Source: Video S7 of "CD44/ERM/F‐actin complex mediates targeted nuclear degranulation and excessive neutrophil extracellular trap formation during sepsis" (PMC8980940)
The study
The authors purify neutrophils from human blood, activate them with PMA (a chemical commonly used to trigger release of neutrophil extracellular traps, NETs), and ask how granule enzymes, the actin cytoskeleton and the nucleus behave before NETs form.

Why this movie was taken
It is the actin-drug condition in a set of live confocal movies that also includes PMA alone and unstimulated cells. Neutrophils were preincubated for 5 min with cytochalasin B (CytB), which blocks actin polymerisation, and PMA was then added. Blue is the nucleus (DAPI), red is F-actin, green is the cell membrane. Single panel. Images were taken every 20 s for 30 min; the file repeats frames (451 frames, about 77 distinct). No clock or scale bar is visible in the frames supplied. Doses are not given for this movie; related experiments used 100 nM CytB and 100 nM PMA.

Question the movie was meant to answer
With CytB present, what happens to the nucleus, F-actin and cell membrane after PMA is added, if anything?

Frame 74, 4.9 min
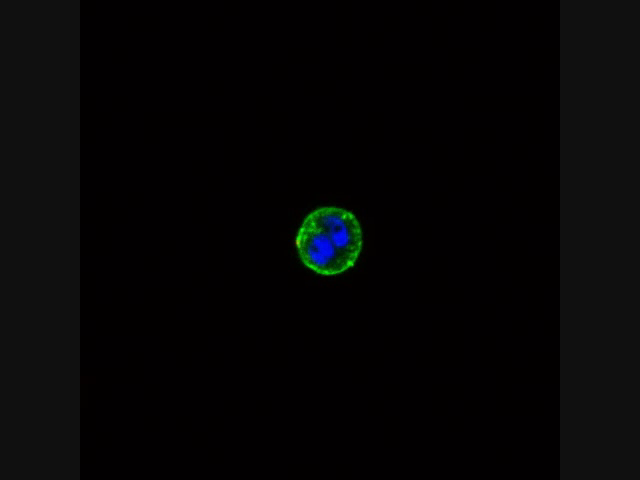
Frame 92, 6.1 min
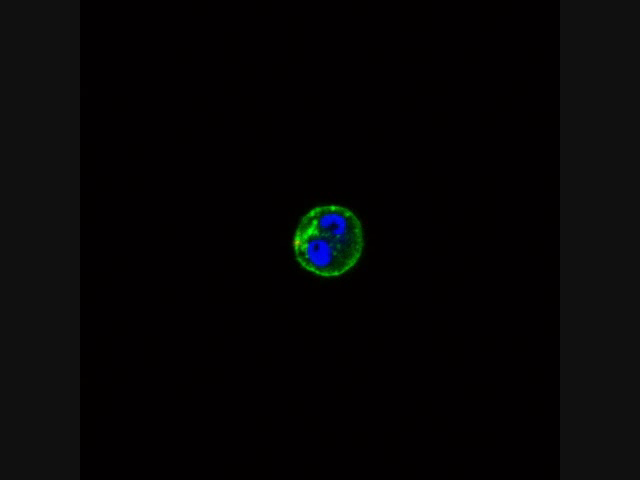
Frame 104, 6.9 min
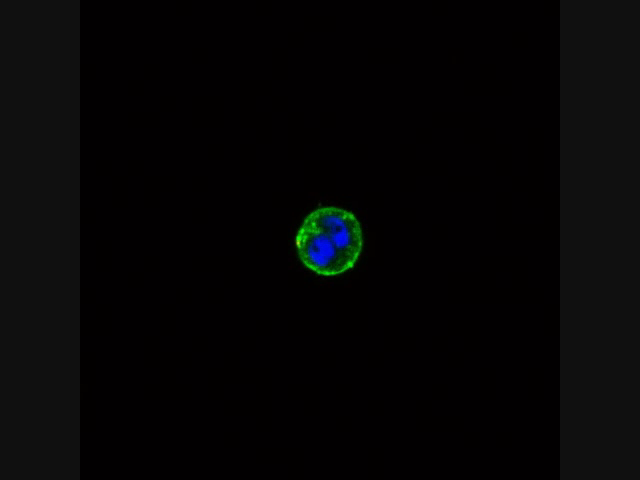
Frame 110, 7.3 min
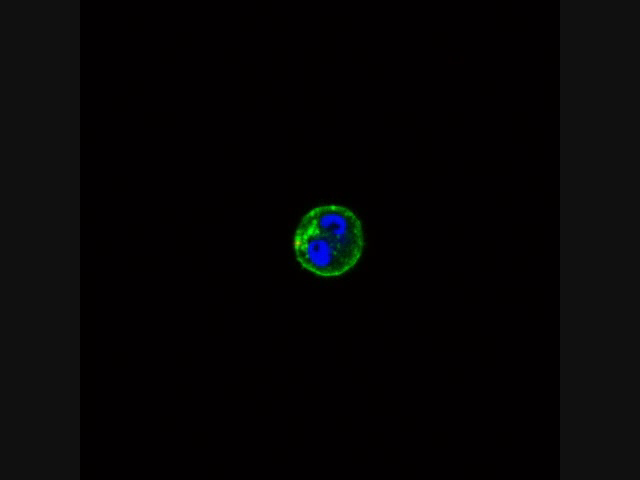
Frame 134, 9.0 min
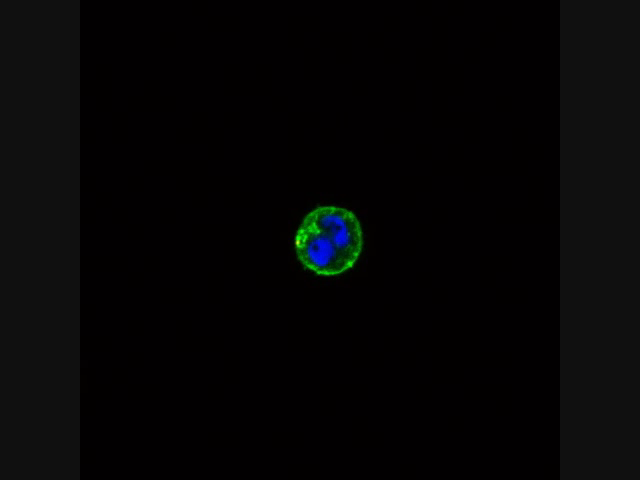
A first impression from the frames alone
The membrane-labelled vesicle cluster appears to become brighter and more ring-like over time. Seen: in close-set nuclear views the cluster is loose and punctate at 4.9 min, shows ring-like profiles by 9 to 12 min, and forms a brighter group of small rings around dark centres by 18.7 to 23.5 min and after. The notes attribute its fast changes to section level, but matched views still suggest a slow net gain. Established: PMA activates membrane traffic and can cause vacuolation in neutrophils, and cytochalasin B enhances degranulation, partly by relieving actin's restraint. Inference: this could be endocytic accumulation, granule-granule fusion into small vacuoles, or simply gradual dye uptake. It would mean PMA signalling is active in this cell although shape and chromatin stay quiet.

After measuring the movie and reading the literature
Membrane ring cluster appears mainly through focus changes
In one drug-treated neutrophil, a cluster of small membrane rings beside the nucleus seems to form over half an hour, but the optical view that shows rings was not imaged in the first eight minutes, the rings are there when it first is, and only a slow brightening of roughly 5-10% remains unexplained.

The first reader saw a loose group of membrane-labelled spots become a brighter nest of small rings beside the nucleus of a neutrophil given cytochalasin B and then PMA. The movie has one cell, no z-stack and no CytB-alone or dye-alone partner, so cause cannot be tested here. The nest is real, and its raw brightness rises about 17%. The question is how much of the change is the cell and how much is the view.

The nuclear image tells which optical view each frame holds. In the first eight minutes there are only a low view, where the cluster hugs the cell edge, and a high view, where it is an oblique band: 0 of 19 images fall in the intermediate view that shows rings, against 40 of 56 later. The first ring-view image, at 8.0 min, already matches the 26-min pattern at 0.91. Four early low-view images, from 0.7 min, resemble that 8.0-min image at 0.90-0.93. In the high view, 7 of 7 matched pairs up to 16.8 min show no brightening, and in the ring view texture is unchanged from 8 to 30 min.

Other measurements go the other way. In the low view, 9 of 9 later images are brighter than their best earlier match, by 4-21%, and look more like the late pattern; but the cell rim is dimmer in all 9, so the section is not the same. In the ring view the cluster gains 7-8%, and 4-12% remains when the far half of the cell is matched. The pattern also rearranges slowly. A small real gain is therefore likely; that it is the main event is not. I put view change as the main source at 0.65.

The gain does not by itself show PMA signalling. The one unstimulated cell (Movie S6) brightens more in this channel, in interior and rim together, though without rings. PMA alone (S1) has a bright perinuclear cluster from the start. Endocytic dye uptake, granule fusion and nonspecific dye transfer all remain untested.

The paper does not report the cluster in the text, captions or figures examined; Figure S5C could be read only as a caption. It already shows surface CD63 rising after PMA with CytB. Large vacuoles after PMA plus cytochalasin D are known from electron microscopy. What is left as new is a small brightening in one cell, of unknown cause. A z-stack from time zero with CytB alone and dye alone would settle it.

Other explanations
1. Real slow accumulation or rearrangement of dye-labelled membrane as the main source, by endocytosis or recycling, PMA-driven or constitutive. For: low-view gain in 9 of 9 matches, ring-view p90 +7.8%, cytoplasm +16%. Against: high view flat in 7 of 7 pairs, ring-view texture flat, falling rim in the same low-view matches. S6, unstimulated, brightens in interior (79 to 127) and rim (61 to 107) alike, so brightening alone does not show PMA signalling; S6 is a global gain and not cluster-specific, and part of it is late spreading, so it is not a proof of dye uptake in S7, where whole-cell green rises only 3%. About 0.22 as main source.

2. Granule-granule fusion or vacuolation. For: known by electron microscopy with cytochalasin D plus PMA. Against: no growth in texture or clear coalescence from 8 to 30 min; no marker. Could have happened unseen before 8 min in the ring view. About 0.1.

3. Red bleed-through: maximum red falls from about 200 to 57 while green rises. Below 0.02.

4. Detector gain or display change: whole-cell green +3%, nuclear blue nearly flat. Below 0.03.

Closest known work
PMC5504967 (opened at passages), the nearest: human neutrophils with PMA plus cytochalasin D on fibronectin form large intracellular vacuoles by electron microscopy. Same: actin drug plus PMA and internal membrane compartments. Differs: cytochalasin D at 10 µg/ml, fixed adherent cells, about 20 min, large vacuoles. Left as new: at most a live, small, slow brightening of a cluster in one cell, cause unknown.
PMC5699187 (opened at passages): lipophilic dye carried by vesicles, proteins or lipoproteins gives mostly intracellular, perinuclear signal in endothelial cells; a nonspecific route, but other cells and 3 h.
PMC4707292 (abstract only): granule-granule fusion in human neutrophils by imaging flow cytometry. 
PMC7132277 could not be opened.

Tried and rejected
Regression on time plus nuclear PCs made the ROI-mean slope negative (-5%) but left p90 and texture at +5-6%; PC2 tracks time, so it over-corrects and is not used. Hole-filling ring count too insensitive. Nearest-nucleus pairs 4-8.2 vs 8.2-18 min were flat (ratios 0.99-1.00, n=8), but pairs 0.5-6 vs 18-31 min were +7-8% with rim -13%, and 7.9-13 vs 18-31 min +6% with rim -6%. My earlier statement that most of the pattern jump falls within a minute of 8.0 min is withdrawn: a high-view image at 6.7 min is already at 0.86, and low views gain slowly later. S1 bright-pixel counts rise to 6 min, then fall while the cell enlarges, so S1 is not a matched control. Saturation and bleed-through rejected.

